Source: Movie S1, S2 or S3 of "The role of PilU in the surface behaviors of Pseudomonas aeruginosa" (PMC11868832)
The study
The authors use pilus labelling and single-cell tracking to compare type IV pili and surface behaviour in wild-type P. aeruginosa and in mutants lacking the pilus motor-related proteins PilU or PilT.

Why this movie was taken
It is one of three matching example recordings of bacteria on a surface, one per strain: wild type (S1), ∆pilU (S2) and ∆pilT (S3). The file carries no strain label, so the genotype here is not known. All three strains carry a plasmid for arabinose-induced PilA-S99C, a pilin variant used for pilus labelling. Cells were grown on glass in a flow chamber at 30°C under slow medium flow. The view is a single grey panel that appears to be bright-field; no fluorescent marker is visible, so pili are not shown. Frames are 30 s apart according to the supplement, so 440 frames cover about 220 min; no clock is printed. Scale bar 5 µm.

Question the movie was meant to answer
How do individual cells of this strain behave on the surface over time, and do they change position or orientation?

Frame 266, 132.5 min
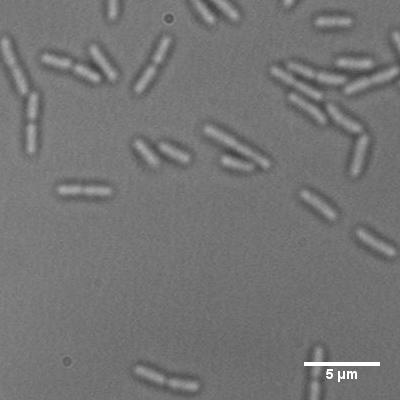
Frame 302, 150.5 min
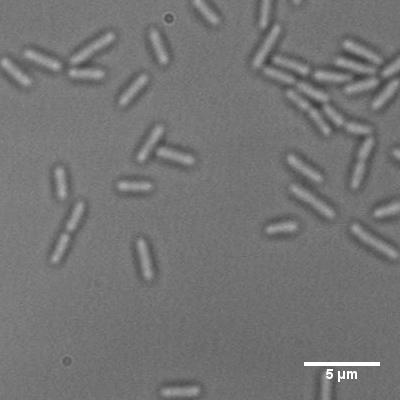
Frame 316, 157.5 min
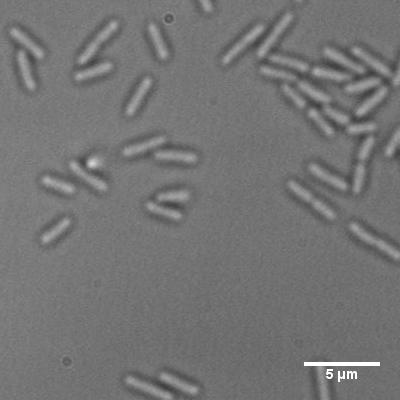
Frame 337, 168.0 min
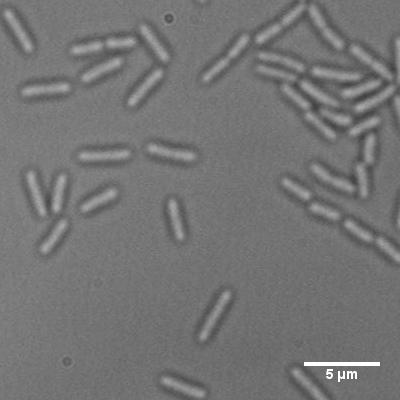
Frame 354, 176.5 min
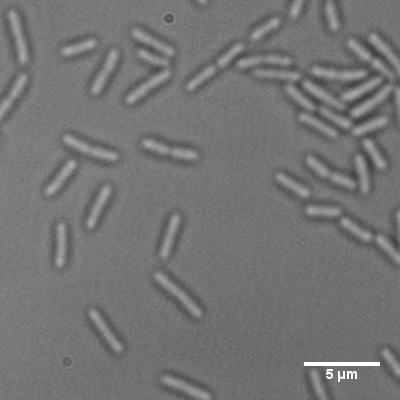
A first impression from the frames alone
An upright cell appears to be carried along by a crawling neighbour. A flat rod tips up as a crawler's pole reaches it (about 153.5-154 min). It is a compact bright spot by 156.5 min, then shifts about 3.5 µm in a minute while staying beside that crawler, and lies down and crawls off after 159.5 min. Standing and walking cells are known in this species. A standing cell that keeps pace with a crawler suggests cell-to-cell pilus or matrix attachment, so motility could be transferred to a neighbour. Inference: the cell could equally be walking under its own power, with the pairing a coincidence.

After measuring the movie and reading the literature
Stood-up cell keeps pace with a crawling neighbour
In one event, a fast-moving bacterium ran into a crawling one, stood on end beside its front tip and travelled with it for about four minutes before lying down and leaving, but the film cannot show whether it was being carried.

This rests on one event, and the key test, seeing a link between the two cells, cannot be run on an unlabelled film with 30 s frames.

Two moving bacteria meet, and one stands up. The first reader saw a resting rod tipped up and carried away by a crawler. The pixels support part of that.

A short cell enters from the right at nearly 4 µm/min. At frame 308 it reaches the flank of a cell crawling up the frame at about 1 µm/min and begins to tilt. By frame 310 it is a compact bright spot beside the crawler's front pole. The resting rod nearby still lies flat with unchanged length (38-40 px against 32-33 px for the newcomer), so the newcomer very probably stood up.

For four minutes the pair move left together. The gap stays at 1.1-1.4 µm, mean speeds are 1.05 and 1.09 µm/min, and step fluctuations correlate (0.66, p = 0.014, eight steps). Against this, the correlation drops to 0.41 (p = 0.07) when the parting step is included and to 0.63 (p = 0.11) for frames 313-318, and the window was chosen after seeing the event. The reported 3.5 µm in a minute is really about 1.2 µm. At frames 319-321 the standing cell slides round the pole, lies down and leaves upward while the crawler continues left. Drift and flow do not explain it.

Was it carried? The film cannot say. The newcomer slowed three-fold on contact and held its offset, which favours contact or a tether. But it was motile before and after, and free standing cells here cover 8-56 px per 30 s unaided. The crawler showed no load and turned while the standing cell sat at its pole. Shared movement of neighbours is not rare: 35 of 341 windows.

Of seven inspected contacts involving a standing or tilted cell, only this one showed joint travel; in the other six the neighbour hardly moved. The two other 30 s films have too few movers to test it.

The paper defines and counts standing up on collision, touch-upright, in Figure 4. The passages read do not describe travel afterwards; Figures 1, 3, 5 and 6 were not viewed. The closest carriage result opened, non-motile S. aureus hitching on P. aeruginosa, is a different mechanism. This is best treated as one touch-upright event with an unproven aftermath.

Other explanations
(a) Passive carriage by the crawler (0.25): fits the fixed offset and unchanged crawler speed. Against: the companion is a mover in its own right; one event; 30 s sampling.
(b) Walking under its own power while in contact, each cell influencing the other (0.35): free upright cells in this film move about 8-56 px per 30 s. The crawler also turned about 50 degrees while the upright cell was at its pole, so influence could run either way.
(c) Coincidence with no link (0.30): in the automatic search 35 of 341 mover windows with a neighbour within 40 px were co-moving, over 8 pairs; only this event was checked by eye, and one other pair (frame 367) includes a low-aspect-ratio object that was not inspected. Against: residual covariance p = 0.014, in a window chosen after seeing the data.
(d) Flow pushing both left (0.07): movers' mean step in frames 271-360 is -1.8 px in x against about 10 px for the pair, and free upright cells go right, up and down.
(e) Drift, focus or splice artefact (0.03): fixed speck stable, no repeated frames.

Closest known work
Nearest: PMC11868832 (opened), same touch-upright response, strains and chamber. What is left as new is only the joint travel after standing, seen once.
PMC9849799 (opened): non-motile S. aureus carried by flagellated P. aeruginosa. Same idea of transport by a motile cell; differs in species, in swimming or swarming rather than twitching, and in a non-motile passenger.
PMC12632253 (opened by keyword only): review of pilus-guided direction control; no match for the searched words on collisions, upright cells or walking.
PMC10281587 (abstract opening only): pilus-dependent interaction in T6SS killing; pili touching cells, not transport.
PMC10519157 (abstract opening only): mechanotaxis and pilus polarity.
Searches in checks returned no report of an upright P. aeruginosa cell carried by a twitching sibling. The older walking papers were not found and not opened, so prior description there is possible.

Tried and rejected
Drift, duplicated frames and bulk flow were tested and rejected as causes. A first co-moving-pair search returned zero and missed the known event because of a too-strict shape filter; it was discarded. The rebuilt search recovers the event at frame 314. Drift figures from a check used the same strict filter and are not relied on. Other contacts of standing or tilted cells showed no joint travel: frames 19-24 (walker lies down against a rod), 145-148 (walker passes a rod), 314-323 (a second newcomer tilts slightly and moves on alone), 371-377 and 424-439 (tilted cells stay in a cluster), and s002.

